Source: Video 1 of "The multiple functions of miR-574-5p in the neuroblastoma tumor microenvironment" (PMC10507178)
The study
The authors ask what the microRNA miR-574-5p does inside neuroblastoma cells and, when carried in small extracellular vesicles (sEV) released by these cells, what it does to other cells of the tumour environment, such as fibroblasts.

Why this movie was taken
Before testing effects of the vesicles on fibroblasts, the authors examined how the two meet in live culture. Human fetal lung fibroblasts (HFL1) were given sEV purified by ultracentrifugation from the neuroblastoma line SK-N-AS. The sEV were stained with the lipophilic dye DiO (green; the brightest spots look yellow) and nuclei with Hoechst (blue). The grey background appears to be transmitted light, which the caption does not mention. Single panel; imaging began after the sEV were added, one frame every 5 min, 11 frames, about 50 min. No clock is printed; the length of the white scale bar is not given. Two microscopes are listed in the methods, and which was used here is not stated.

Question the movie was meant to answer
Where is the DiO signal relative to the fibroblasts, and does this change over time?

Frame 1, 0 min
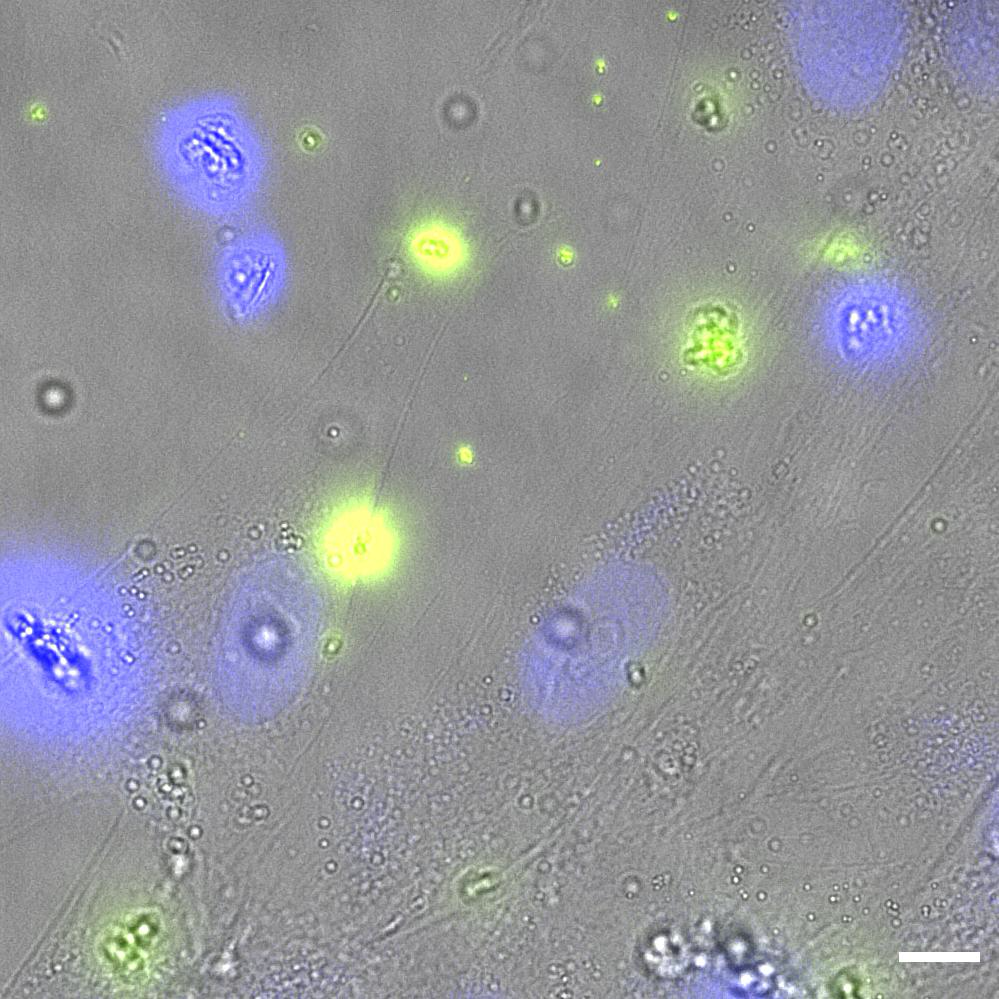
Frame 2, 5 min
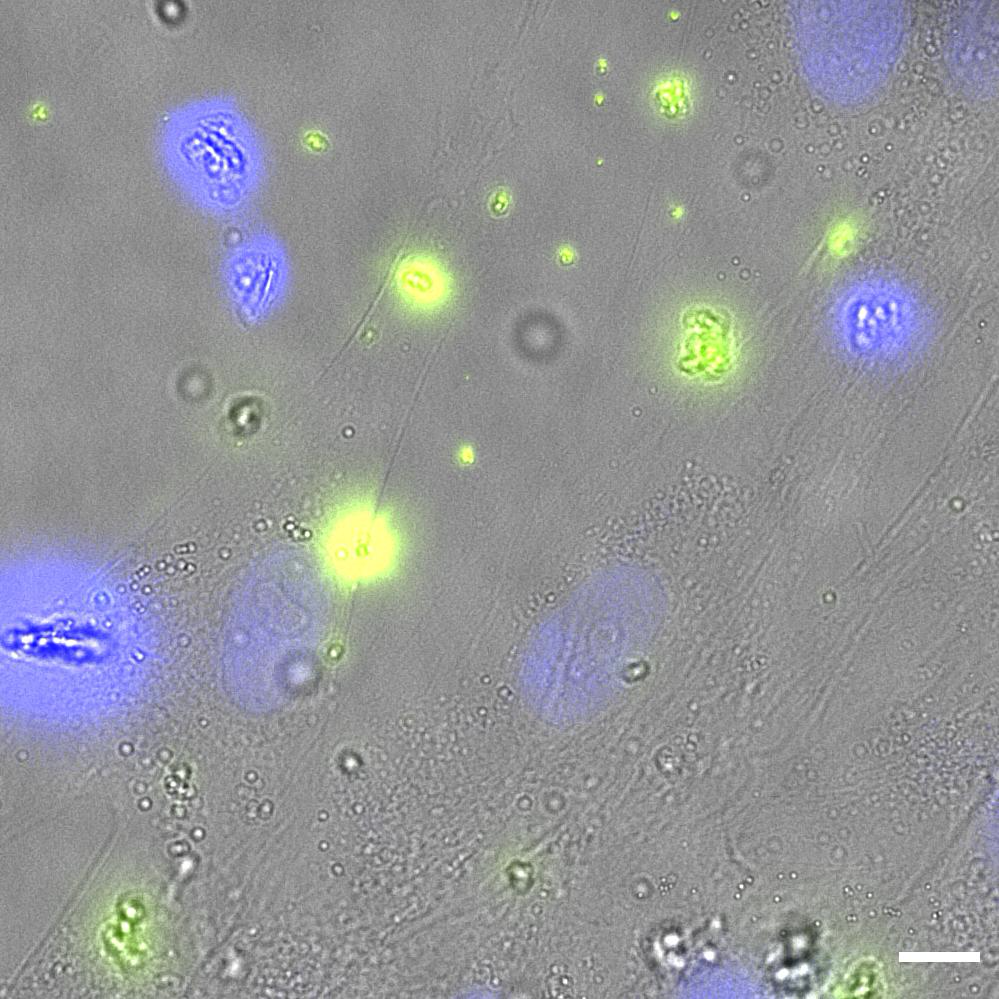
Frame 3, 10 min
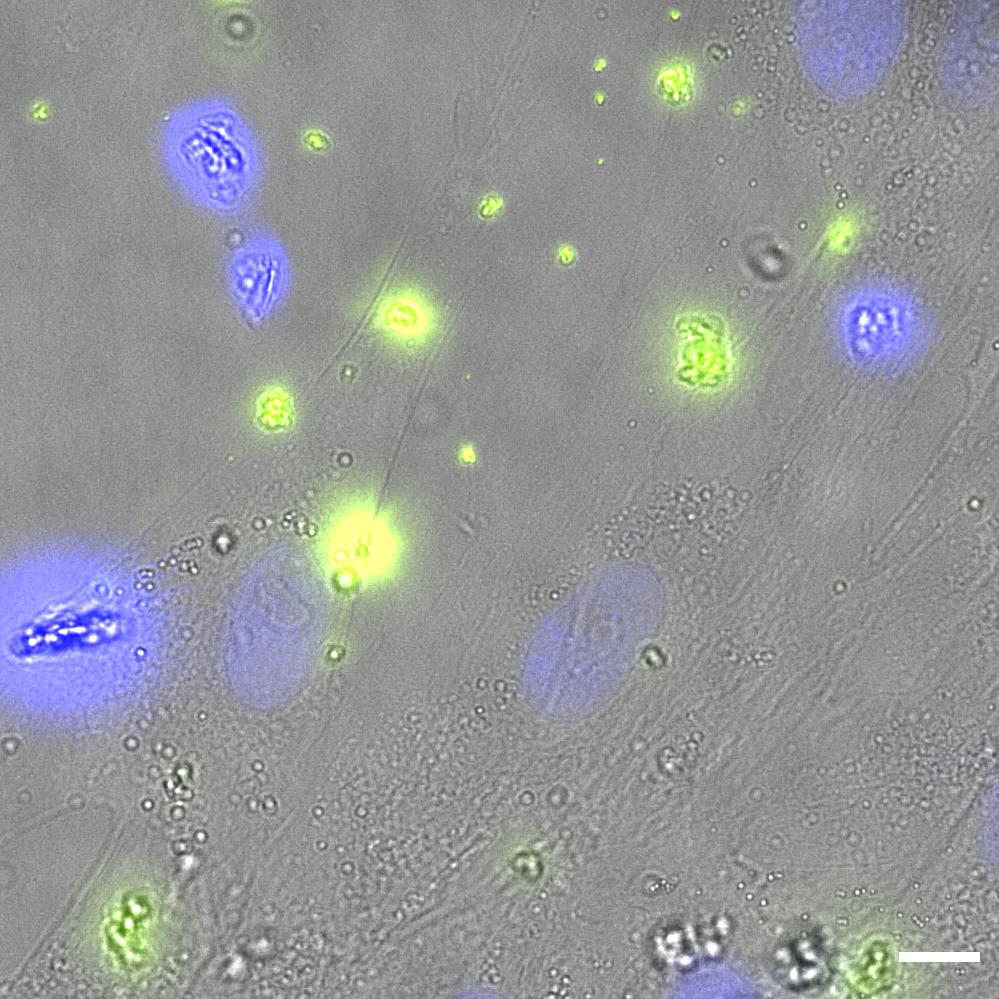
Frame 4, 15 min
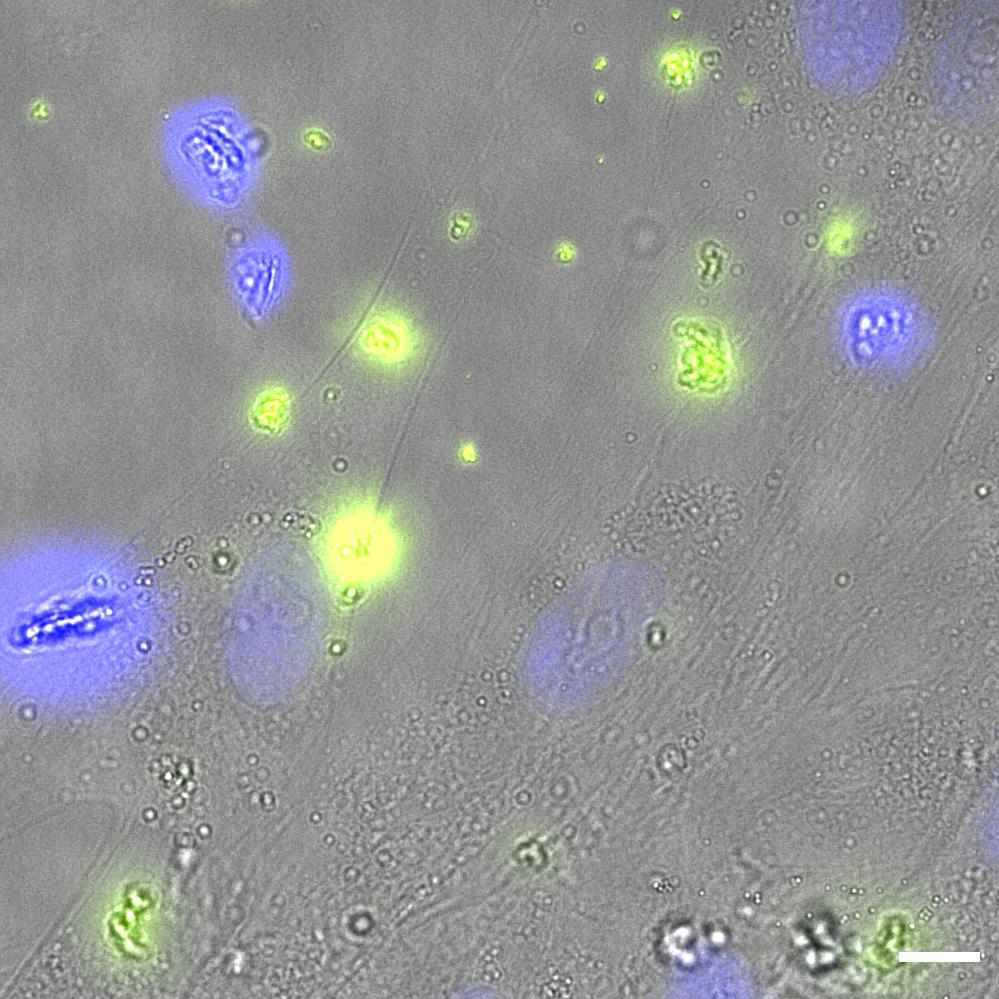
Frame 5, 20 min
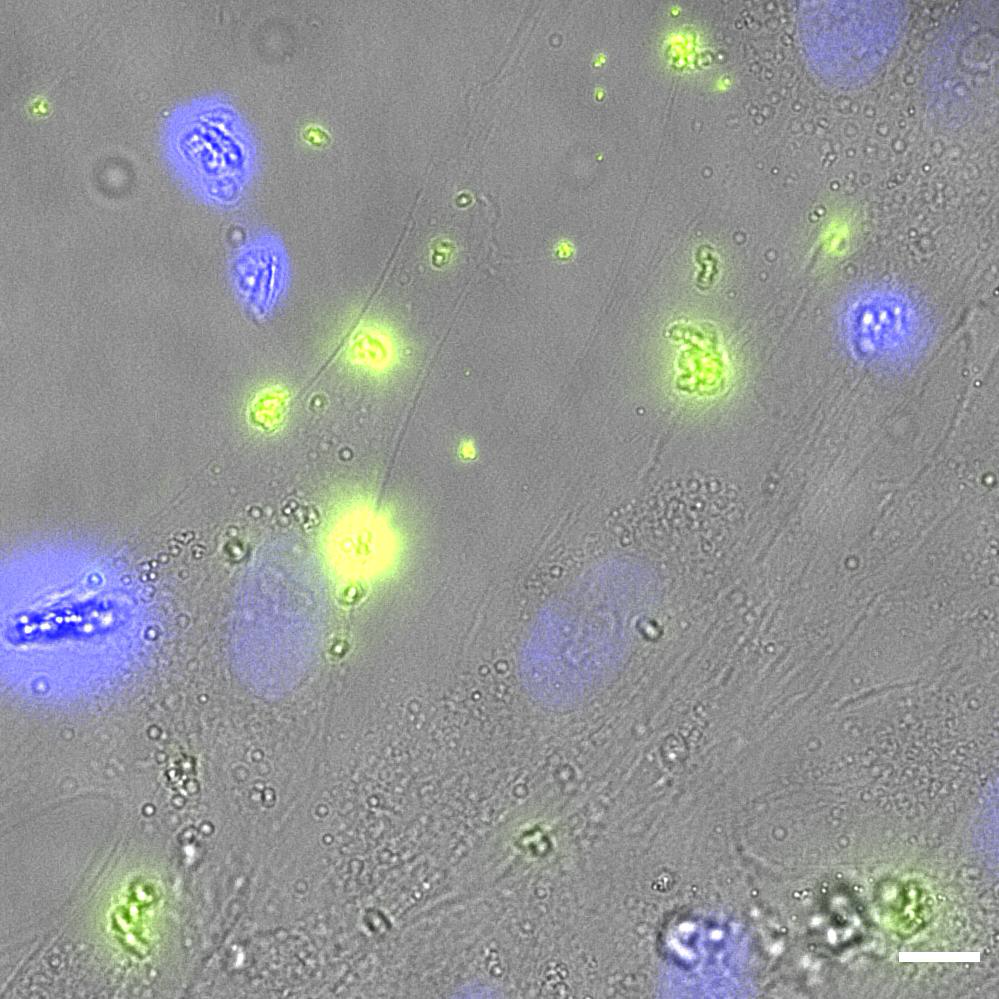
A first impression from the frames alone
Same lane at different times: the later cargo crosses the same place at roughly half the speed. By eye on the close-ups, the companion, the bright body and the trailing cluster follow nearly the same narrow curved path. They pass the same points 10 to 25 min apart, within about a small body's width. The trailing cluster reaches at 35 min roughly where the bright body was at 10 min, and at 50 min roughly where it was at 15 min. Over that stretch it covers in 15 min what the bright body covered in 5 min, having slowed from about 0.8 to 0.2 µm/min if a nucleus is 20 µm long. Meanwhile the bright body, further in, keeps about 0.6 to 0.7 µm/min. A fixed map of speed against distance from the cell body cannot give this. Either the distal flow fades with time, or speed depends on the cargo, for example because the trailing cluster gained a partner particle by 40 min. This goes beyond the notes, which compared speeds only at equal times.

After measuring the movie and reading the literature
Later particles slow down earlier on same lane
On one narrow lane of one fibroblast, two later dye-labelled clumps started inward almost as fast as an earlier one but slowed to half its speed or less a few micrometres farther on; what caused this was not tested.

What drives these particles could not be tested: the movie has no actin, adhesion or membrane label, no inert beads and no vesicle-free control. I could not measure the cell edge, and an attempt to follow the cell's own features found too few. What can be stated is how four particles moved in one lane of one fibroblast.

Fibroblasts draw their surface and underlying actin rearward, and attached objects can ride along. The first reader saw a late clump cross the same place more slowly than an early one. Tracking confirms it for 2 of 2 late cargoes, which are neighbours and so not independent. After drift correction they run within 0.7 µm of the bright body's path once in the lane. Static dots show apparent speeds of at most 0.09 µm/min, and a second method agrees in 23 of 25 steps. Micrometres assume a 10-µm bar; ratios do not.

The effect depends on place. The outer segment takes the early bright body 4.4 min and both late cargoes 5.6 min. The next takes 4.6 min against 8.8 and 9.7. The third takes 2.8 (companion) and 4.5 (bright body) against 10.9 for the cluster. A bead farther out still moves at about 0.6 µm/min. So 'the distal flow fades' fits poorly; a slow region lying farther out at later times fits better.

Several measurements go against a simple version. Early on, the companion farther in is faster than the bright body behind it. Both dip at 15-20 min and partly recover. At the inner end the order reverses: the later bright body is faster than the earlier companion was. The bright body does not hold 0.6-0.7 µm/min, as first reported.

Load by the partner is unlikely, because the cluster slowed while the partner was 7.3-4.7 µm away and the smaller partner repeated its transit times. Different binding or parallel sub-lanes remain possible. Uneven timing is unlikely, since another clump kept a steady speed.

The nearest paper I opened, PMC2535565, shows the slow-flow zone advancing outward as adhesions form. If the same happens here, only the use of vesicle clumps as probes is new. The source paper cites the movie for internalisation and reports no movement analysis in what I read. I rate this a sound measurement with modest interest. The next test is actin and adhesion markers at 10-30 s, with inert beads and a vesicle-free control.

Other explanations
1) Uniform fading of distal flow. Against: outer segment 5.6 min at both 19 and 28 min versus 4.4 min at 1 min; distal bead still about 0.6 µm/min at the end; a mild outer fade remains possible. About 0.08.
2) Cargo size, load or binding. Against size/load: the cluster fell from 0.89 to 0.49 while the partner was still 7.3-4.7 µm away; the smaller partner repeats the cluster's transit times; early fast cargoes are one small, one large. For: early and late cargoes are different objects (2 versus 2), so binding differences are untested; needs equal inert beads. About 0.15.
3) Different sub-lanes or height. Offsets up to 0.7 µm (companion up to 2.4) could mean different fibres; ridges shift sideways. Untested; needs z and actin. About 0.13.
4) Drift, identity switch, uneven frame timing. Drift corrected; 23 of 25 steps reproduced by template matching; a clump at the top stays at 0.31-0.40 µm/min for frames 2-7, which uneven timing would not give. About 0.04.
5) A fixed map of speed against distance from the cell body. Cannot give the transit times for identical cargo in one lane, but survives if rival 2 or 3 is true.

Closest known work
Nearest: PMC2535565 (passages opened): in spreading cells retrograde flow is fast in the lamellipodium (0.5-7 µm/min) and slow in the lamellum (0.05-2.5), and the slow zone advances outward as adhesions form. Same: flow slowing locally and the slow zone moving outward, if my reading holds. Different: phase features and labelled actin and adhesions; no vesicles. Left as new: only that successive vesicle clumps in one fibroblast lane show such a change.
PMC5299216 (passages opened): beads on Swiss 3T3 lamellipodia move toward the nucleus; the introduction says flow slows in the lamellum and bound objects move at actin speed. No repeated use of one lane.
PMC2518865 (passages opened): HPV-16 particles ride protrusions at 2.2 ± 0.8 µm/min, all particles on one protrusion at identical speed. Here speed differs by place and time.
The exosome filopodia-surfing report was searched by title and not returned; known from memory only.

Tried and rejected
Native lane features as a cargo-free test: the matcher passed its control (23 of 25 steps) but found only 7 features; 2 moved along the lane at fitting speeds (0.90 at 5-10 min, 0.49 at 20-25 min), 1 moved at 0.82 close to the bright body, 2 were near-still or backward and 2 gave implausible jumps: inconclusive. Field-wide slowing: right cluster 0.28 to 0.03 µm/min over frames 1-8, then a 1.07 jump while a neighbouring cell shifts; top clump steady at 0.31-0.40: no common fade. Ridge filter for the cell edge: no clear tip. Linear fit of speed for 10 central steps, R2 0.45 place, 0.74 time, 0.83 both: too few and not independent, not used as a test. Drift and noise as cause. The single step of the last distal object (1.61 µm/min) could be an identity switch and was not used. Searches for vesicle-clump transport on fibroblasts: no direct match.

